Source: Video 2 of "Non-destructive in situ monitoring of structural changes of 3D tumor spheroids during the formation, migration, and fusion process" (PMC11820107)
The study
The authors built a low-cost holder that places a small first-surface mirror beside tumor spheroids in a 35 mm petri dish, so that an ordinary inverted microscope can image a spheroid from below (bottom-view, x-y plane) and from the side (side-view, x-z plane). Spheroids are grown in 2% agarose micro-wells (radius 1 mm, depth 2 mm) in culture medium.

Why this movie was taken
It demonstrates use of the device on a spheroid in an agarose micro-well, going from the bottom-view to the side-view by adjusting the sample stage. Transmitted-light imaging, with no fluorescent marker mentioned; colours carry no specific label and are affected by the medium, agarose and lamp. Single panel; the printed labels name the agarose micro-well and the side-view of the spheroid. The cells are probably human prostate cancer DU 145, the study's spheroid line, but this is not stated for this movie. No treatment is mentioned. Scale bar 200 µm. No clock is printed and the frame interval is not given.

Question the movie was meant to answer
How can the side-view of a spheroid in a micro-well be located starting from its bottom-view, and what is seen in each view?

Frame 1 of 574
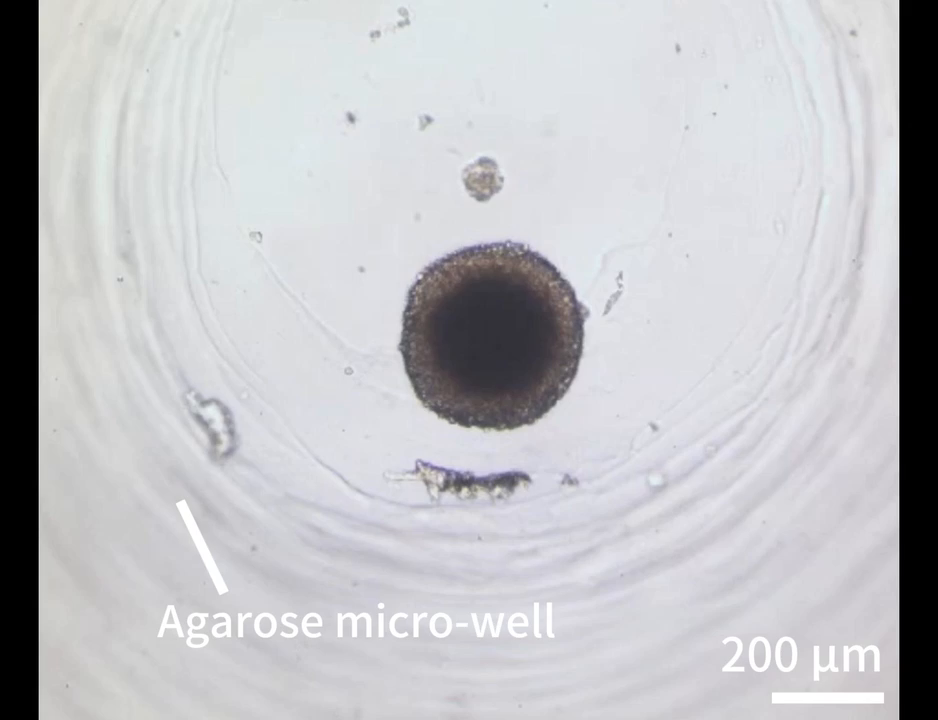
The tumor cells have already assembled into one compact spheroid, resting on the floor of a non-adhesive agarose micro-well. Agarose offers cells almost nothing to grip, so in such wells they settle, hold one another through cadherin junctions (known from other spheroid work), and contract into a rounded mass. The result here is a nearly circular aggregate about 330 µm across, with a fairly smooth, granular edge where single surface cells are just discernible and no cells visibly spread outward, so cell–cell cohesion is winning over attachment to the gel.

Its centre transmits almost no light while the rim is translucent, as expected where light crosses the most cell layers. Oxygen and nutrients enter only by diffusion, so the deepest cells, some 165 µm from the medium, may be hypoxic, but darkness alone cannot show hypoxia or necrosis.

A smaller cluster, roughly 75 µm wide, sits apart and probably consists of cells that never joined; the irregular fragments nearby could be dead cells or agarose scraps.

This bottom view gives only the spheroid's x-y outline. Its height, and whether it is a true sphere or flattened under gravity, remain hidden; the mirror's side view is meant to reveal them.

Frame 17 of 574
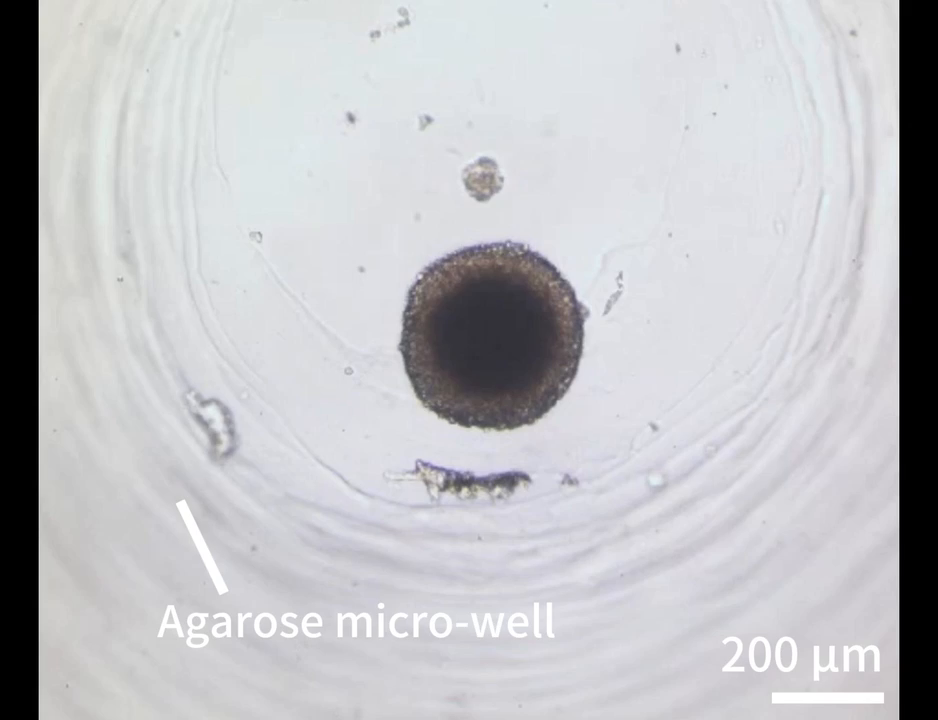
The spheroid holds its shape and place: its outline, its granular rim of surface cells and its opaque centre are all unchanged, and no cell leaves or joins it. This is expected if the movie runs at roughly live speed, since cell rearrangement and compaction in spheroids generally take hours. The stillness therefore says little about whether the aggregate has finished compacting or is still growing.

The small cluster also stays put, about 75 µm from the spheroid's edge. Cells bind only what they can touch, so the two must meet before they can join. In similar concave agarose wells, satellite clusters of DU 145 cells often drifted to a parent spheroid and fused within about 10–24 hours, while others stayed apart for two days (PMC10419262), so either fate is open here. The lack of drift in either body suggests that the medium is calm and both are resting on the well floor, though a bottom view cannot confirm that contact.

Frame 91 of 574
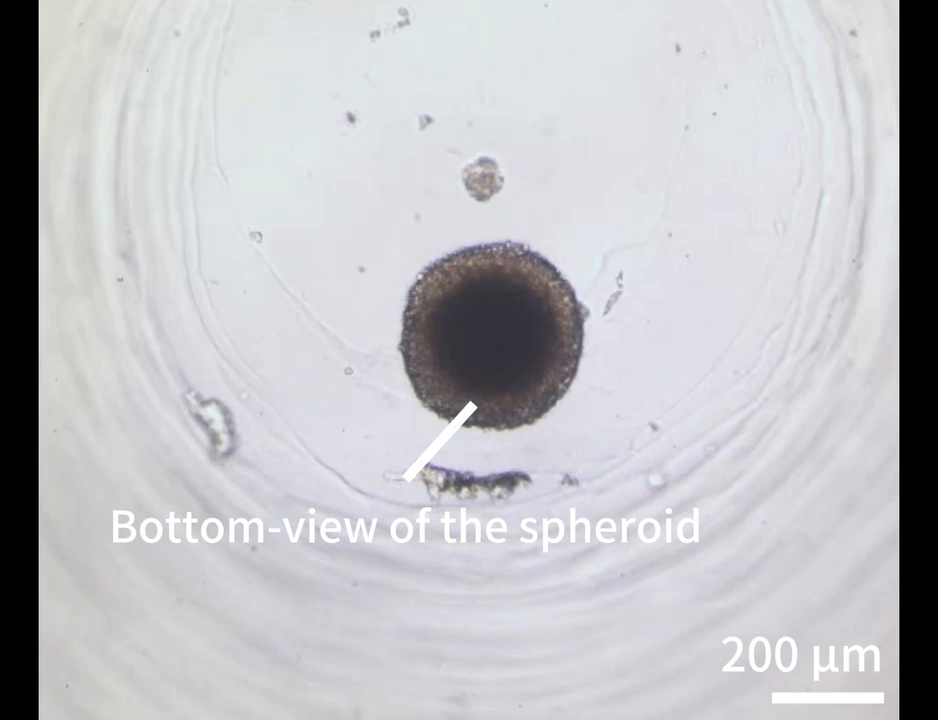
The spheroid did not visibly change: its outline, its surface cells and the separate small cluster all hold their places, and only the label changes, now naming this as the bottom view. A small bump on the spheroid's flank, roughly one or two cells wide, neither sinks in nor detaches. It may be a loosely bound cell or small clump, or debris stuck to the surface.

The steady picture does offer one hint about the hidden dimension. Light transmission falls gradually from the rim to the centre, which suggests that the stack of cells thickens inward, as in a sphere or dome; a thin, flat-topped disc of uniform tissue should look more evenly dark. Denser packing or dying cells in the core could add to the darkness, so the spheroid's height still has to be seen from the side.

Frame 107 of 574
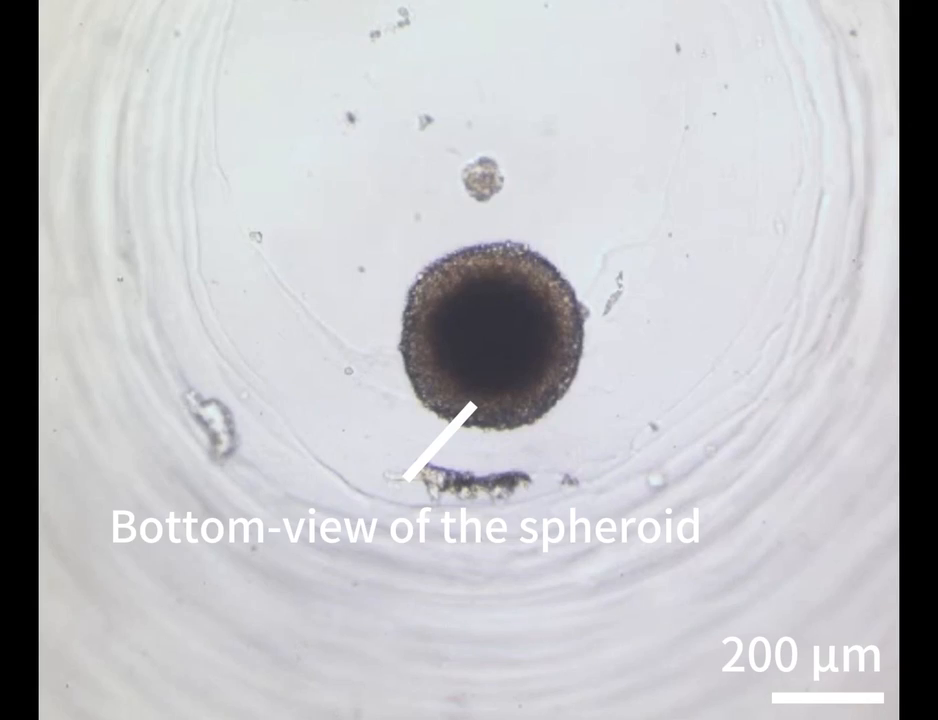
The spheroid and the small cluster did not visibly change: neither moved, and the bump on the spheroid's flank stayed attached. This again fits a recording too brief for cells to rearrange, and it means the bottom-view outline should still describe the same aggregate when it is seen from the side.

The two bodies make a useful comparison. The small cluster lets light through even at its middle, as the spheroid does only toward its rim. If both hold the same kind of cells, the simplest explanation is that light crosses far fewer cell layers in the cluster, which supports thickness as a main cause of the spheroid's dark centre, though it does not rule out a dense or dying core. The cluster's edge is also lobed, with rounded cells bulging out, so its cells are probably less tightly compacted than those at the spheroid's smoother surface.

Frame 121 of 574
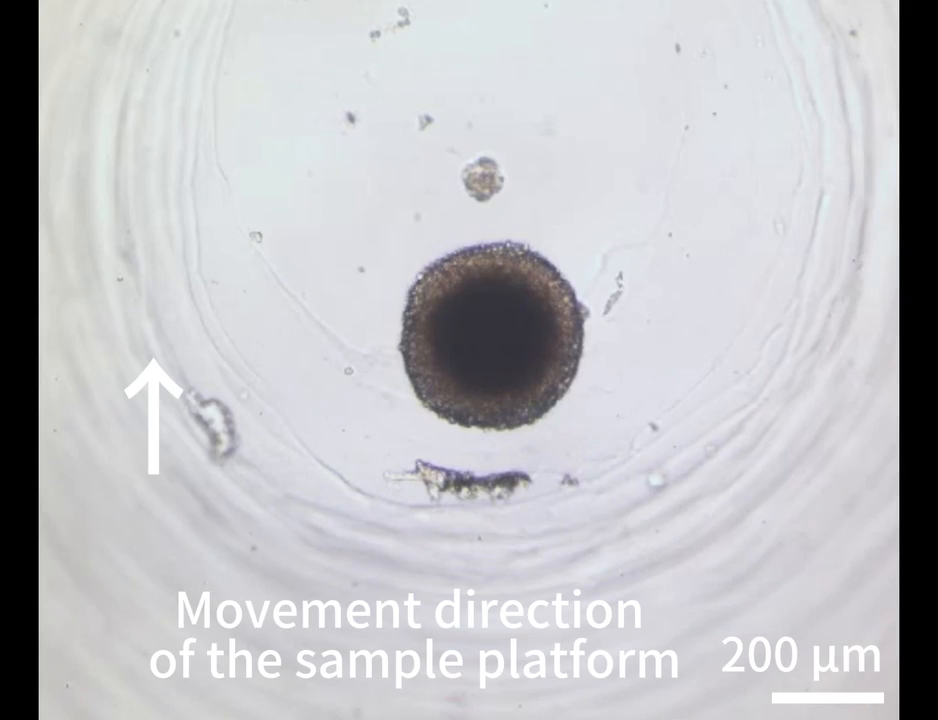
The spheroid and the small cluster did not visibly change. Neither has moved yet, although the new label announces the direction in which the sample platform will be shifted. With the pointer gone, the spheroid's edge can be followed all the way round: the granular layer of surface cells is continuous, with no gap and no cells streaming out onto the agarose, which supports the earlier reading of a cohesive, non-spreading aggregate.

The coming shift is passive transport, so spheroid, cluster and well moving together will not mean that cells are migrating. It may also offer a mild mechanical test. Cells held to one another but hardly to the gel could let the spheroid rock, roll or lag behind the well floor, whereas a spheroid that keeps its place relative to the cluster and fragments would be settled enough to resist the disturbance. Staying put would not by itself prove adhesion, since weight and slow stage motion could also hold it there.

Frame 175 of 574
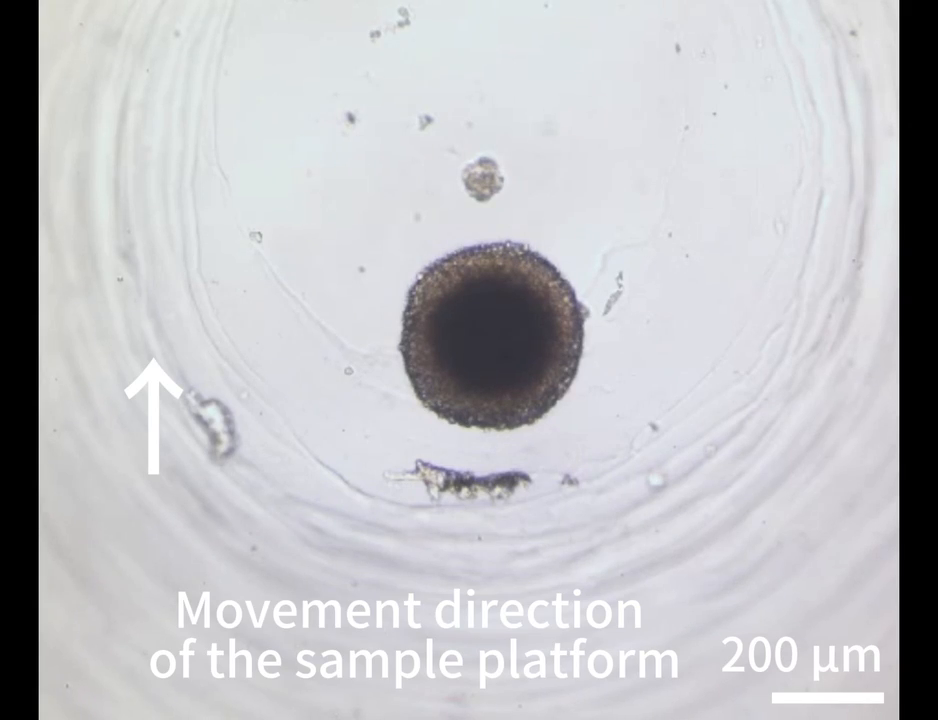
The spheroid and the small cluster did not visibly change, and the sample platform has not yet begun to move, so the mechanical test raised in the last note has not started. The spheroid's surface cells show no shedding or spreading at this resolution, and the gap to the cluster stays the same.

Where the two bodies rest bears on why they remain separate. The spheroid lies about 230 µm from the centre of the smooth well floor, nearer one wall, while the cluster sits only about 50 µm from that centre. In agarose wells of this size, DU 145 spheroids were found at the centre of concave bottoms, whereas clusters on flat bottoms lay scattered (PMC10419262). An off-centre spheroid therefore suggests either a shallow floor or something that keeps it from rolling, such as weak sticking to the agarose or a slight tilt. The floor's profile cannot be read from below.

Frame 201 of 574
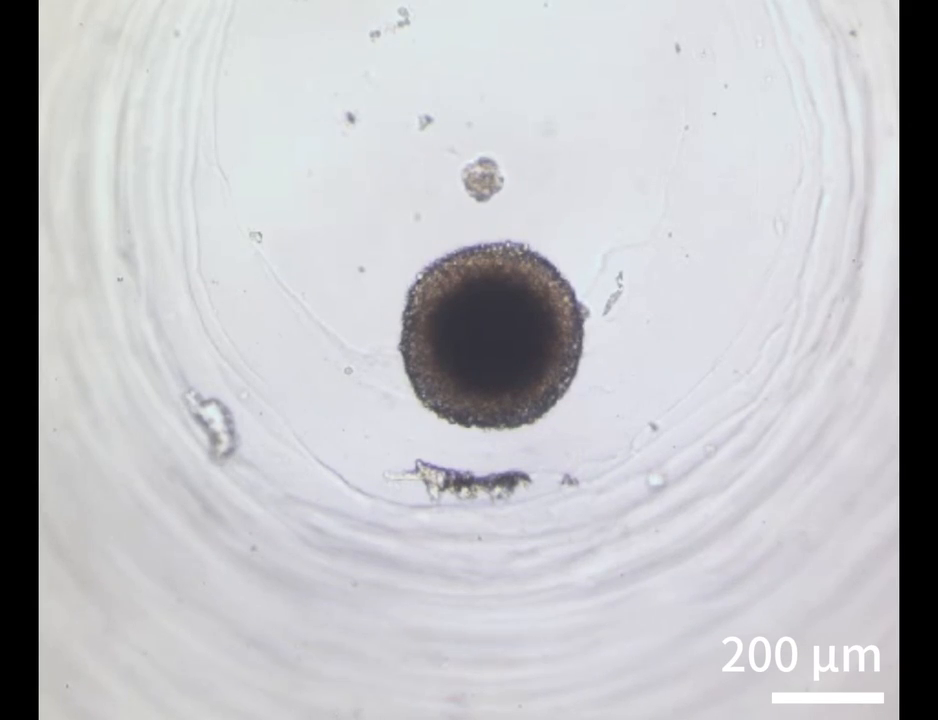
The spheroid and the small cluster did not visibly change. Neither has moved, the platform shift has still not begun, and the spheroid's surface layer and flank bump are intact, so there is still no test of how firmly the aggregate rests on the agarose.

With the label gone, the well around the spheroid can be read more fully. The smooth central floor is only about 1 mm across, whereas the stated well radius of 1 mm would make the well about 2 mm wide. The concentric ridges around the floor probably mark a curved or stepped flank narrowing toward the bottom; similar agarose wells are cast on 3D-printed pillars (PMC10419262), whose print layers could leave such steps. A flank like this would funnel settling cells inward, so two separate bodies near the bottom need some other reason not to have met. No obvious cell layer has spread over the visible flank, consistent with agarose's poor adhesion, though parts of it are out of focus.

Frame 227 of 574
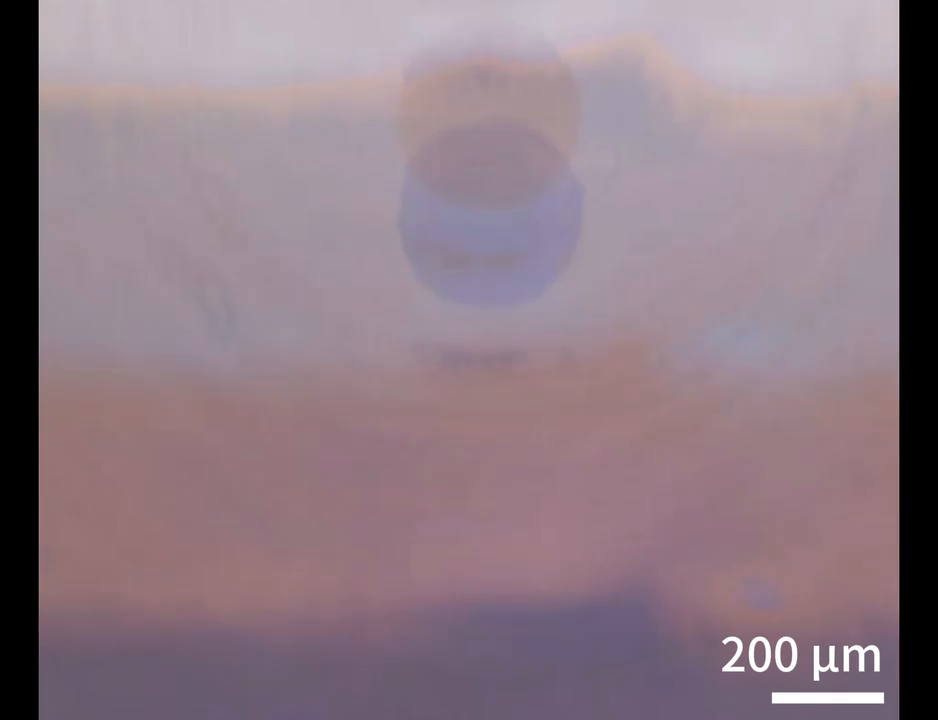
The spheroid is being carried passively as the platform shift begins, and its cells are not migrating. Spheroid, small cluster and nearby fragments all travel together toward the cluster's side. The two overlapping discs are one spheroid blended from successive moments of a fast shift, so they show neither a split nor a fusion, and their odd transparency says nothing about its tissue.

This starts the mechanical test raised earlier. Early in the shift, while the well is still readable, the spheroid keeps its spacing to the cluster and fragments over roughly 400 µm, with no obvious rolling, lag or change in its round outline. The aggregate is therefore cohesive and settled enough to follow the gel, through weight, weak sticking or both; a small rotation could go unseen.

The well then leaves the field, and a blurred edge, perhaps of the agarose or mirror holder, sweeps in. The fading discs are residual images, so they no longer report the spheroid's state.

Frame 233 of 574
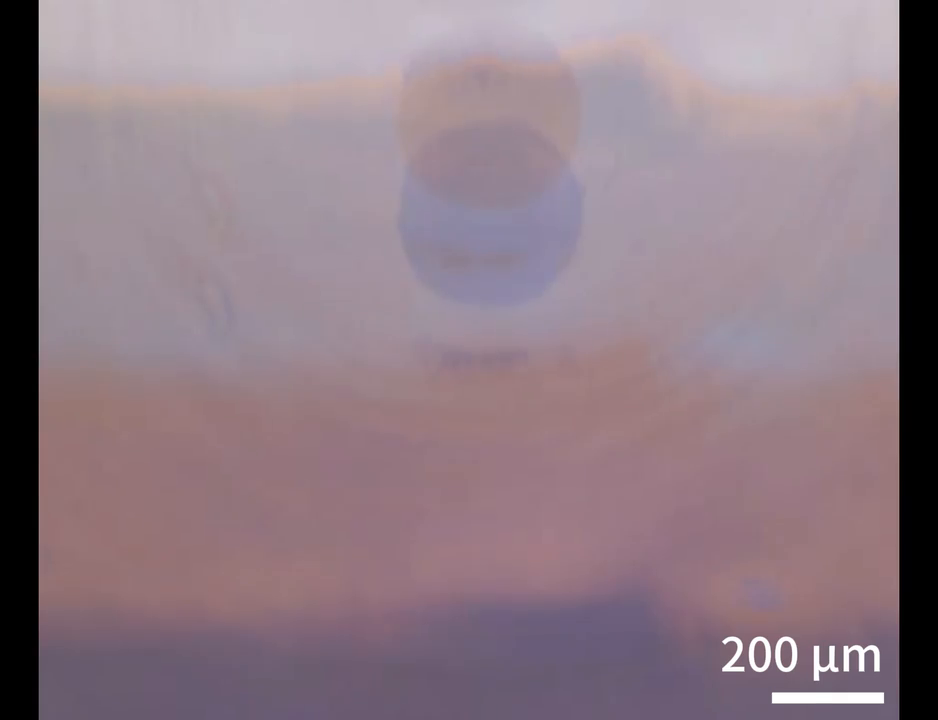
The spheroid cannot be assessed here, and nothing visibly changed. The overlapping discs, the blurred edge and the background all hold still because a single picture is being shown throughout, so the stillness does not mean that the platform or the medium has stopped.

Each disc is about 330 µm wide, matching the bottom-view outline, and stays sharp against a blurred background, so they are most likely leftover images of the spheroid rather than two aggregates or a side view. They carry no information about its shape or thickness now.

Moving the dish also stirs the medium, which tugs on loosely held bodies. The compact spheroid should resist this better than the lighter small cluster or the flank bump, but neither can be followed here. A clear side view could show whether the spheroid still rests on the agarose.

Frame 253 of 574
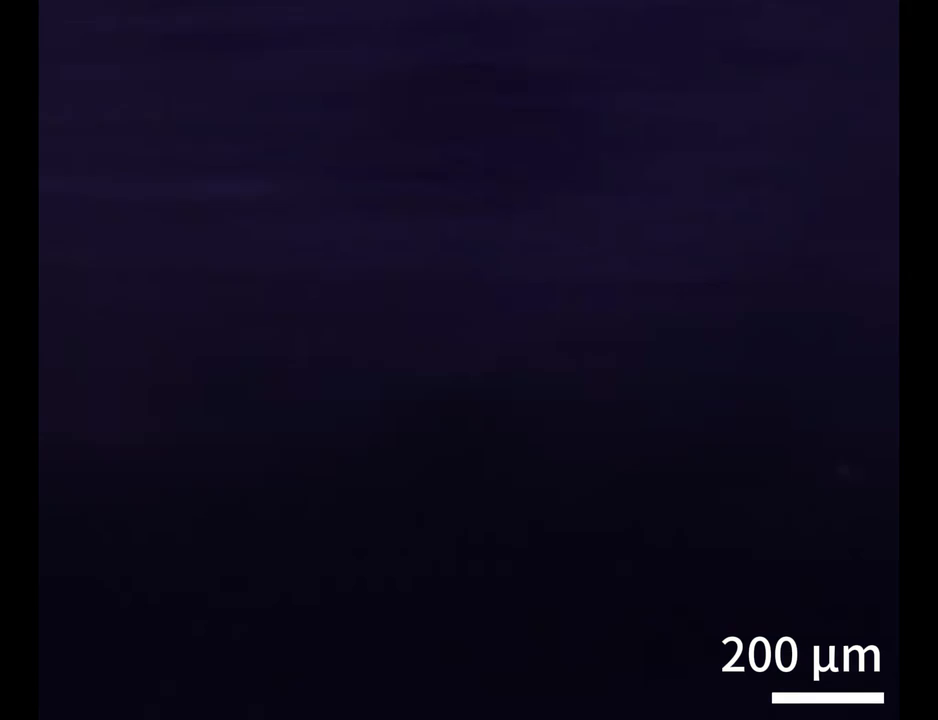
The spheroid is now out of the direct view, so its cells cannot be assessed. The darkness comes from the light path and is not a change in the tissue: the whole field dims in steps to almost black. The two discs fade out in place and never travel as a body carried by the platform would, which supports reading them as leftover images of the spheroid.

A different, very dim scene takes their place by the end, with fine streaks, a broad darker patch and a low mound on the border of a darker zone. Light is probably now arriving by way of the mirror, a path that delivers much less of it, so the aggregate's side view may already be here, underexposed and out of focus.

The living aggregate should still be in its well, carried along with the agarose. Cell rearrangement in spheroids is generally far slower than this move, so any difference seen from the side should mainly reflect the new viewing direction, unless the motion itself has rolled or displaced the spheroid.

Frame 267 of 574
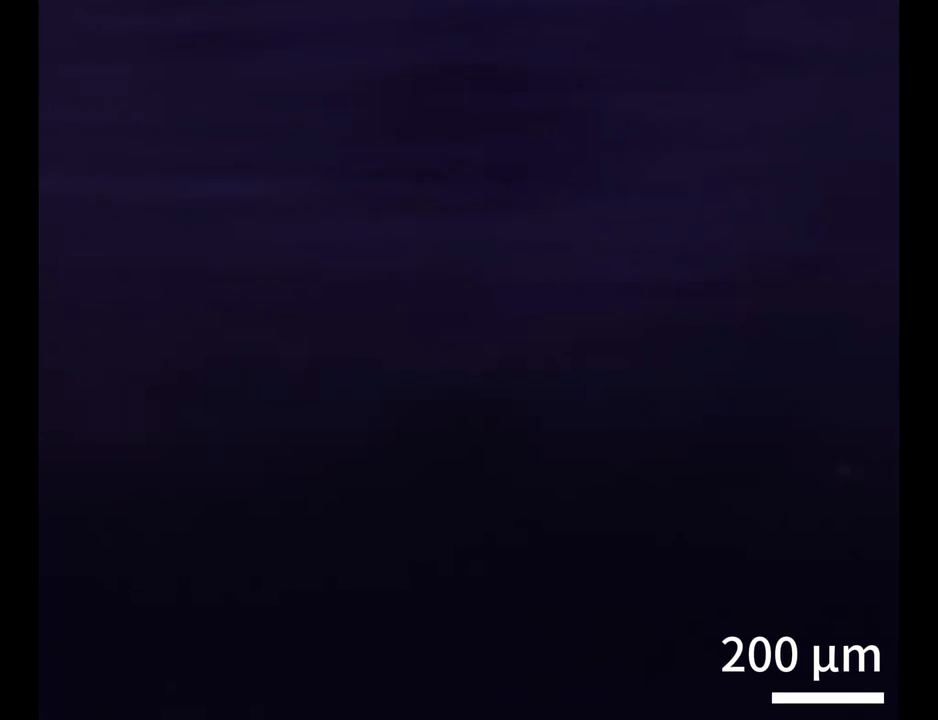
The spheroid and the small cluster cannot be identified, and nothing visibly changed: one dim picture is held, with only faint flicker. This interval therefore cannot show whether the platform has stopped, or whether the aggregate rolled, shed its flank bump or kept its spacing from the cluster during the move.

The darker patch within the dim glow and the low mound beneath it have no cellular edge or granular surface, so neither can yet be read as the spheroid or ruled out. The glow is probably light arriving by way of the mirror. A side view needs light that has crossed the spheroid roughly horizontally, through medium and agarose, and its longer path puts the image at a different focus. A living spheroid could therefore lie within the mirror's reach and still be unrecognisable until the light and focus are adjusted.

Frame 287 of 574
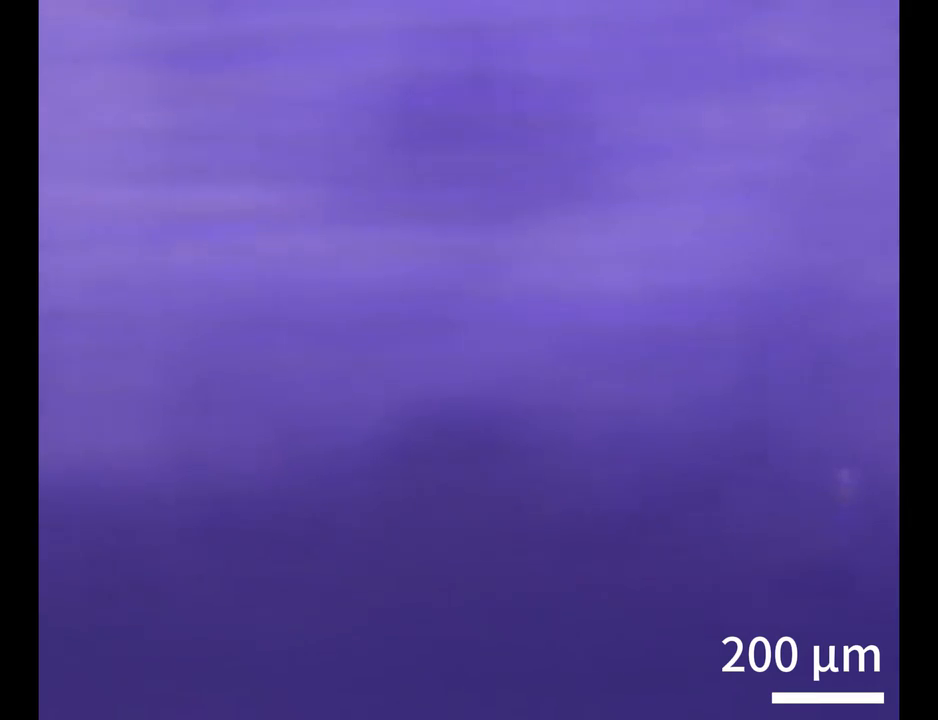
The spheroid cannot yet be identified, but much more light is now recorded from the mirrored scene, so its side view may be close. The field brightens abruptly while the blurred structures stay where they were, which fits a raised lamp or exposure setting rather than any change in the tissue.

The brighter picture shows that the darker patch is a real feature. That patch, roughly 400 µm wide, and a low mound about 300 µm wide on the border of the darker zone are both broadly spheroid-sized. Either could be the aggregate far out of focus, or agarose, well wall or holder, since neither shows a cellular edge.

Late in the interval the fine streaks soften and a small speck smears out, probably because focus or platform is being adjusted. The smear is not cell movement, and the spheroid's height and contact with the agarose remain unknown.

